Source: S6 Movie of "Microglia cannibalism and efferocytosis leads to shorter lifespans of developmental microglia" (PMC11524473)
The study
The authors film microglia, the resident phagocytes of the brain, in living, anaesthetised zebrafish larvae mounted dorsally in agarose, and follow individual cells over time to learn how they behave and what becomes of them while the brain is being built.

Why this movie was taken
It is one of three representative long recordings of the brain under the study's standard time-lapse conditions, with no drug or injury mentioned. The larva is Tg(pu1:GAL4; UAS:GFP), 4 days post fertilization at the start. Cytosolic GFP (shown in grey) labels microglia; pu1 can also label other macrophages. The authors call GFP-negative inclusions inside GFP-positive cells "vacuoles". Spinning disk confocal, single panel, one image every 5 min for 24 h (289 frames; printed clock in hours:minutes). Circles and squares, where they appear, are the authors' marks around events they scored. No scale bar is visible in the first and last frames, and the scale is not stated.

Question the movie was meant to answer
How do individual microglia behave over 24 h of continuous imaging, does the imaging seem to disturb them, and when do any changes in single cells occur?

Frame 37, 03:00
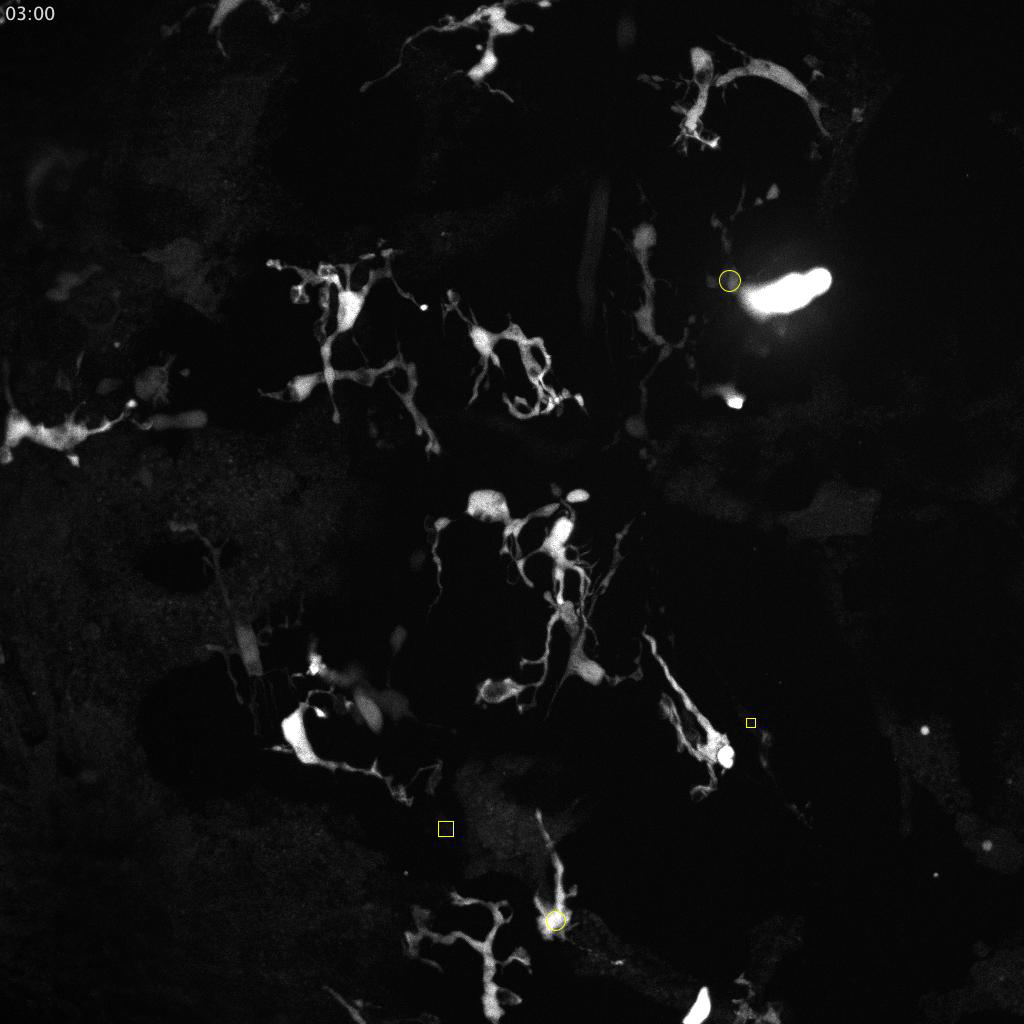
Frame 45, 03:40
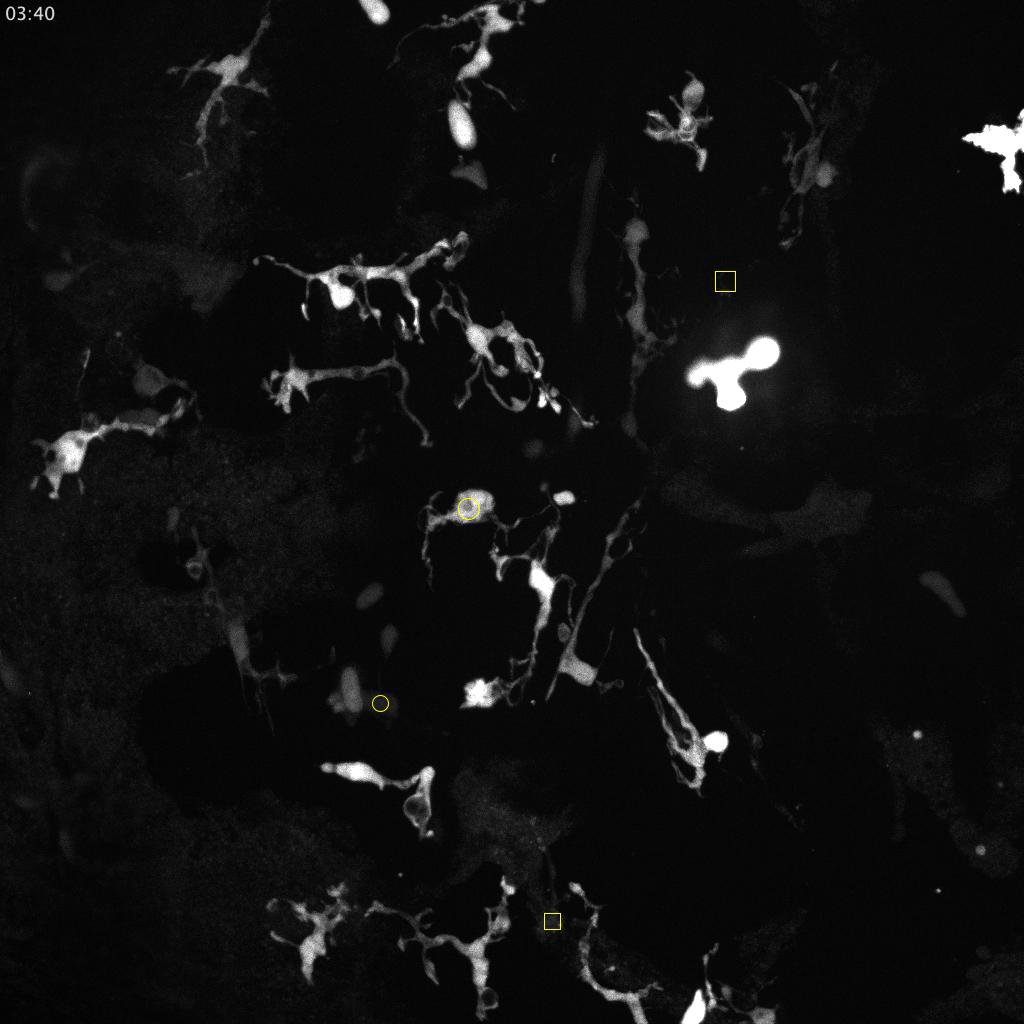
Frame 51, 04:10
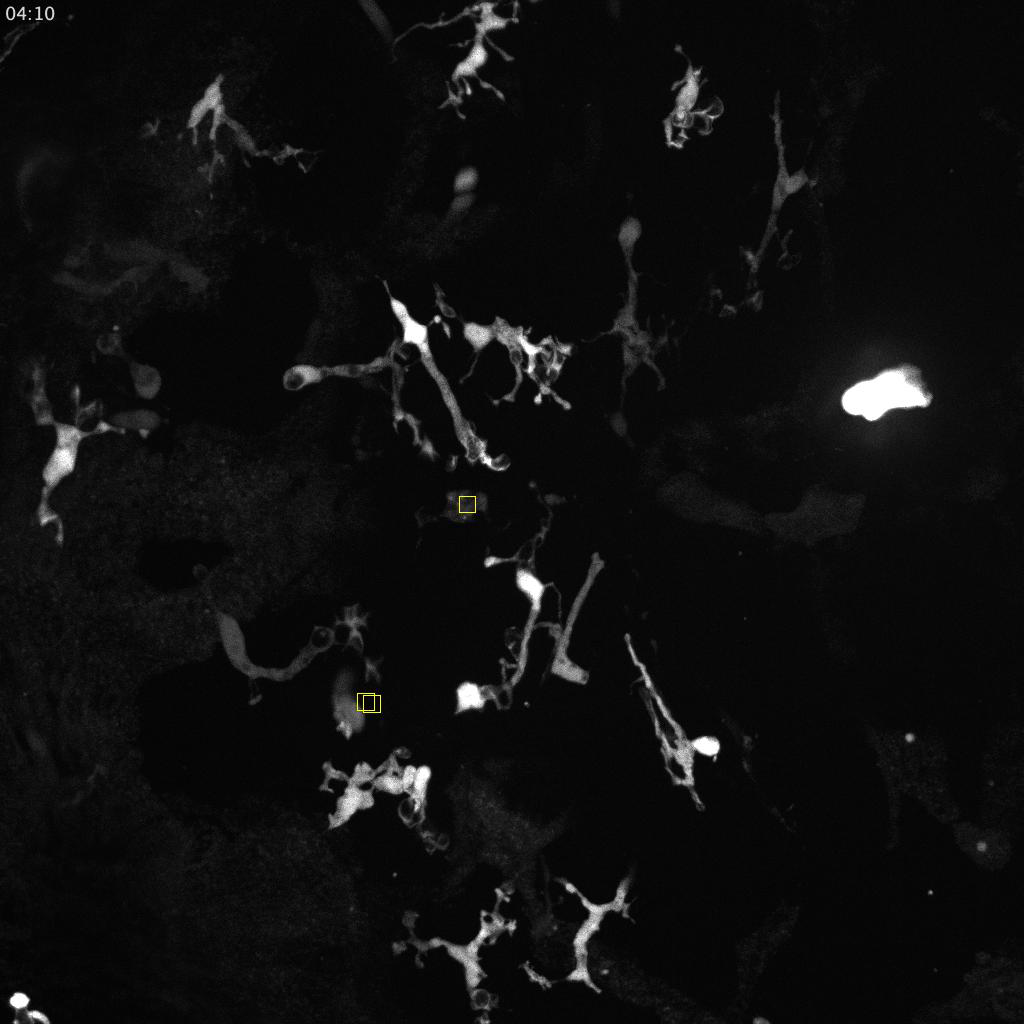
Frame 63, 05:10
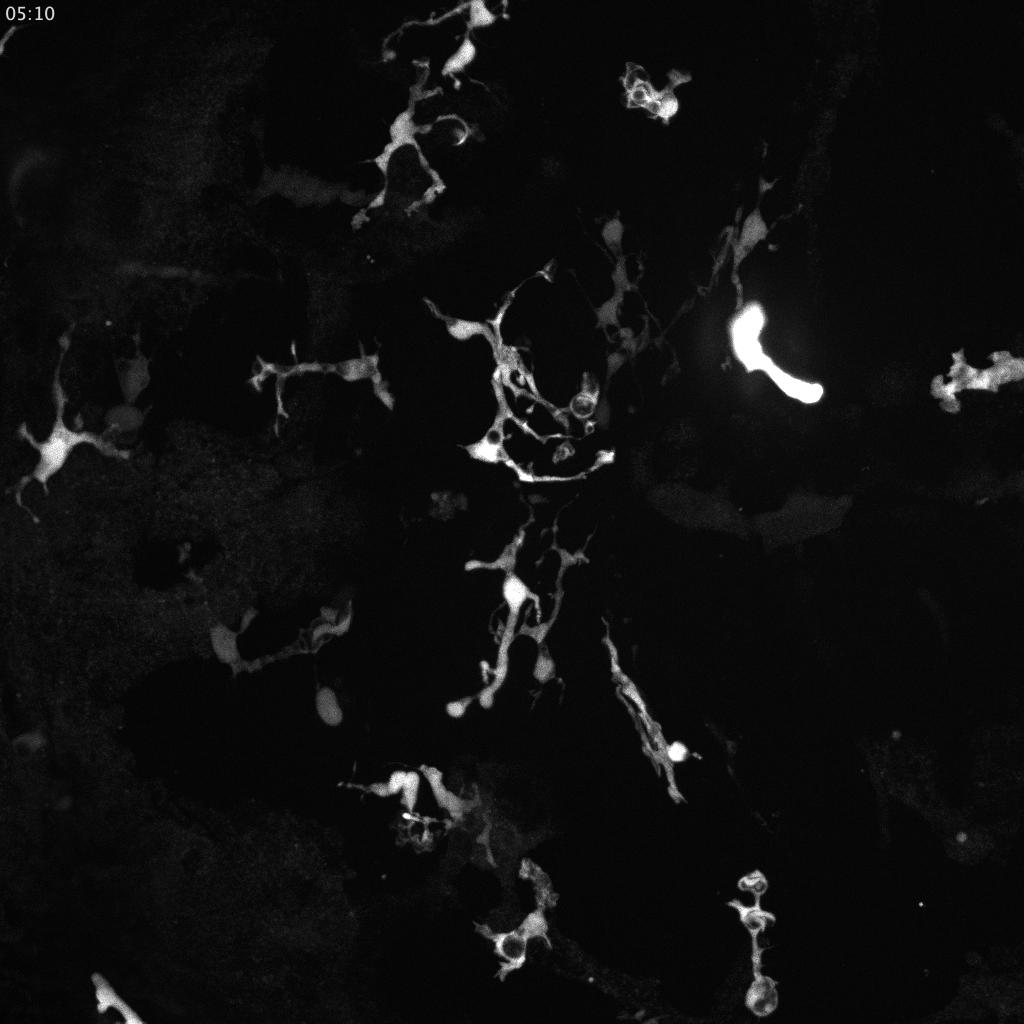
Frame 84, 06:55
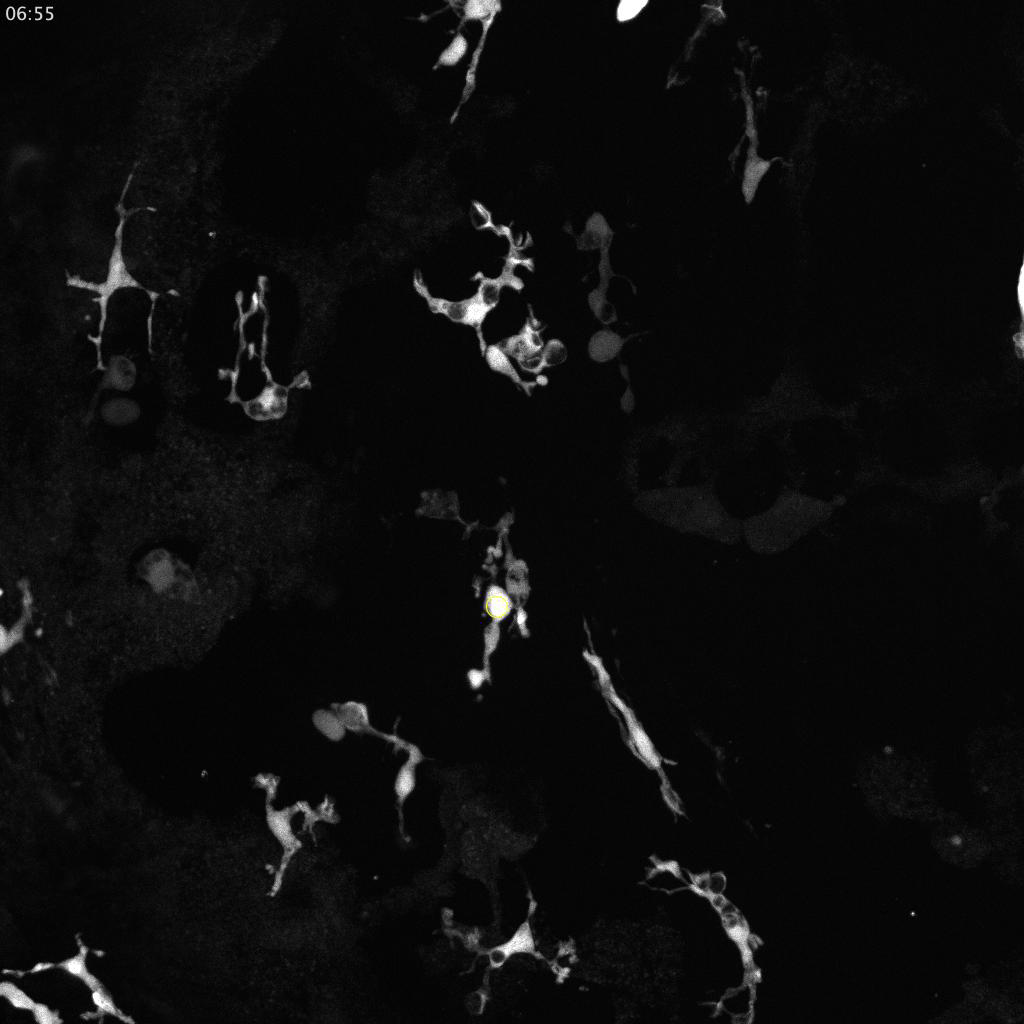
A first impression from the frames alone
Marked microglial losses come in near-simultaneous pairs of separated cells. After the first loss (01:30-01:35), the other eight fall into four pairs: 02:40-02:45 with about 02:50, two at 03:20-03:25, two at 04:00-04:10, and the beaded cell's loss by 07:15 with the swelling cell's dilution from 07:15. Pair members are not neighbours, and nearby cells keep moving, so direct contact between the two dying cells is unlikely. A brief tissue-wide stress (perfusion, oxygen, illumination, movement) or a diffusible signal could tip susceptible cells together. Chance is a real alternative, because seven losses lie within about 2.6 h, so the expected spacing is already short.

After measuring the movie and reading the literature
Paired microglial deaths: chance not ruled out
In one zebrafish recording, six of nine marked microglia vanish as three close-timed pairs within about 85 minutes, a pattern that chance inside such a short burst can give and that was not seen among the five marked deaths in two sister movies.

The decisive tests could not be run: blind rescoring at higher time resolution, and records of heartbeat, flow, stage and light. What follows rests on nine marked deaths in one fish and five in two others.

Microglia in this larva do disappear abruptly. Cells A, E, F and H dim in place within one to three 5-min frames and leave a faint ghost while neighbours stay bright. This agrees with the bursting that the authors call necroptosis.

Three of the four claimed pairs, six of nine losses, are real as numbers: frames 34 and 35, 41-42, and 50 and 51. The fourth fails. Cell H is lost by frame 88, while cell I dims slowly, is marked dead at 95 and persists as a ghost until about 106. The reader matched the end of one death to the start of another.

Is three too many? Seven losses fall within frames 34-51, so about one close pair is expected by chance. Against my reading, the one-frame test gives p 0.02-0.04 on scored times and 0.006-0.019 on fitted times, and cell C, which I first doubted, is plainly lost. For it, a two-frame window gives 0.04-0.14, pooling the three movies gives 0.04-0.25, and dropping cell G, very faint and overlapped, gives 0.13-0.18 at one frame. None is corrected for having noticed the pattern first. Pair members are as far apart as any two marked cells. In S7 and S8 no marked deaths are closer than 45 min, but that is three intervals.

No field shift, dimming or blur accompanies frames 41-42, 50-51 or 88. From frame 24 to 32 a shadow moves up the field, halving tissue signal and dimming a stationary dot without widening it. It looks optical (inference). It ends just before the burst, so a disturbance might have provoked the burst, but the first death precedes it and it happens once.

The paper marks these deaths and says they occur throughout the 24 h. I found no analysis of intervals in the text read or in Figs 1-4. All 14 marks in three movies fall in the first 9.2 h, which may be scoring. Known death waves spread contiguously at about 5.5 um/min, unlike this pattern.

Conclusion: coincidence within a burst, about 70% likely. Seen: three close pairs. Untested: any cause.

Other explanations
1. A common stress set off the BURST, not the pairs (about 15%). For: the only dimming of this size and length in the three movies ends just before B and C are lost, and seven losses follow in about 90 min. S7 has only small fluctuations (0.91-1.17 of baseline near f262-284); S8 none beyond the limits. Against: A dies at f20, before it; the shadow moves across the field and also dims a stationary dot, so it looks optical (inference); one event in one fish. No test of cause was possible.
2. Repeated brief tissue-wide stresses, one per pair (about 7%). For: the one-frame p values. Against: no shift, dimming or blur at f41-42, f50-51 or f88. Heartbeat, flow and oxygen were not recorded.
3. A signal from one dying cell kills its partner (about 4%). For: lags of about one frame. Against: separations are typical of all cell pairs. A known death wave moves about 5.5 um/min, too slow for 221-660 px in about 5 min if a pixel is about 0.3 um (scale not stated; assumption).
4. Losses faked by focus, drift or dimming (about 2%). Against: A, E, F and H dim in place in 1-3 frames while neighbours stay bright. G is too faint and overlapped to exclude this.
5. Marks placed in batches (about 2%). D and E are both squared at f41, although D is still visible then and gone at f42. This shifts a pair by one frame but does not create it.

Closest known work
Nearest: PMC11524473 (opened; source): same movie and deaths; no analysis of timing between cells found. Left as new: only the three close pairs, which chance can explain.
PMC11639682 (opened in part): ferroptosis spreads as a trigger wave at about 5.5 um/min, coordinating deaths. Differs: contiguous, ordered in space, ferroptotic, cultured cells and avian limb; in the source Fer-1 did not significantly reduce microglial debris.
PMC11527359 (opened in part; primer on the source): microglia shrink, burst and are cleared; nothing on synchrony in the passages read.
PMC12830592 (opened in part): pyroptosis, apoptosis and necroptosis all contribute to basal neutrophil and macrophage turnover in zebrafish larvae; timing between cells not seen in the passages read.
Other searches: no title or opening about synchronous microglial death.

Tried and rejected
A first loss detector gave 751-801 events per movie, mostly motion. A stricter one gave 118 in S6 and recovered six of nine marked losses. Two scripts returned no output and were rerun. Segmentation of cell I was contaminated by neighbours. Half-loss fits place B and C about f32, earlier than the images show, because of the dimming and the marks inside the ROI, so I use the image times for these. A uniform laser drop was rejected: the gain change moves across the field. A flat 24-h rate gives p about 0.001, the wrong null because it only detects the burst. My first doubt about cell C was withdrawn.

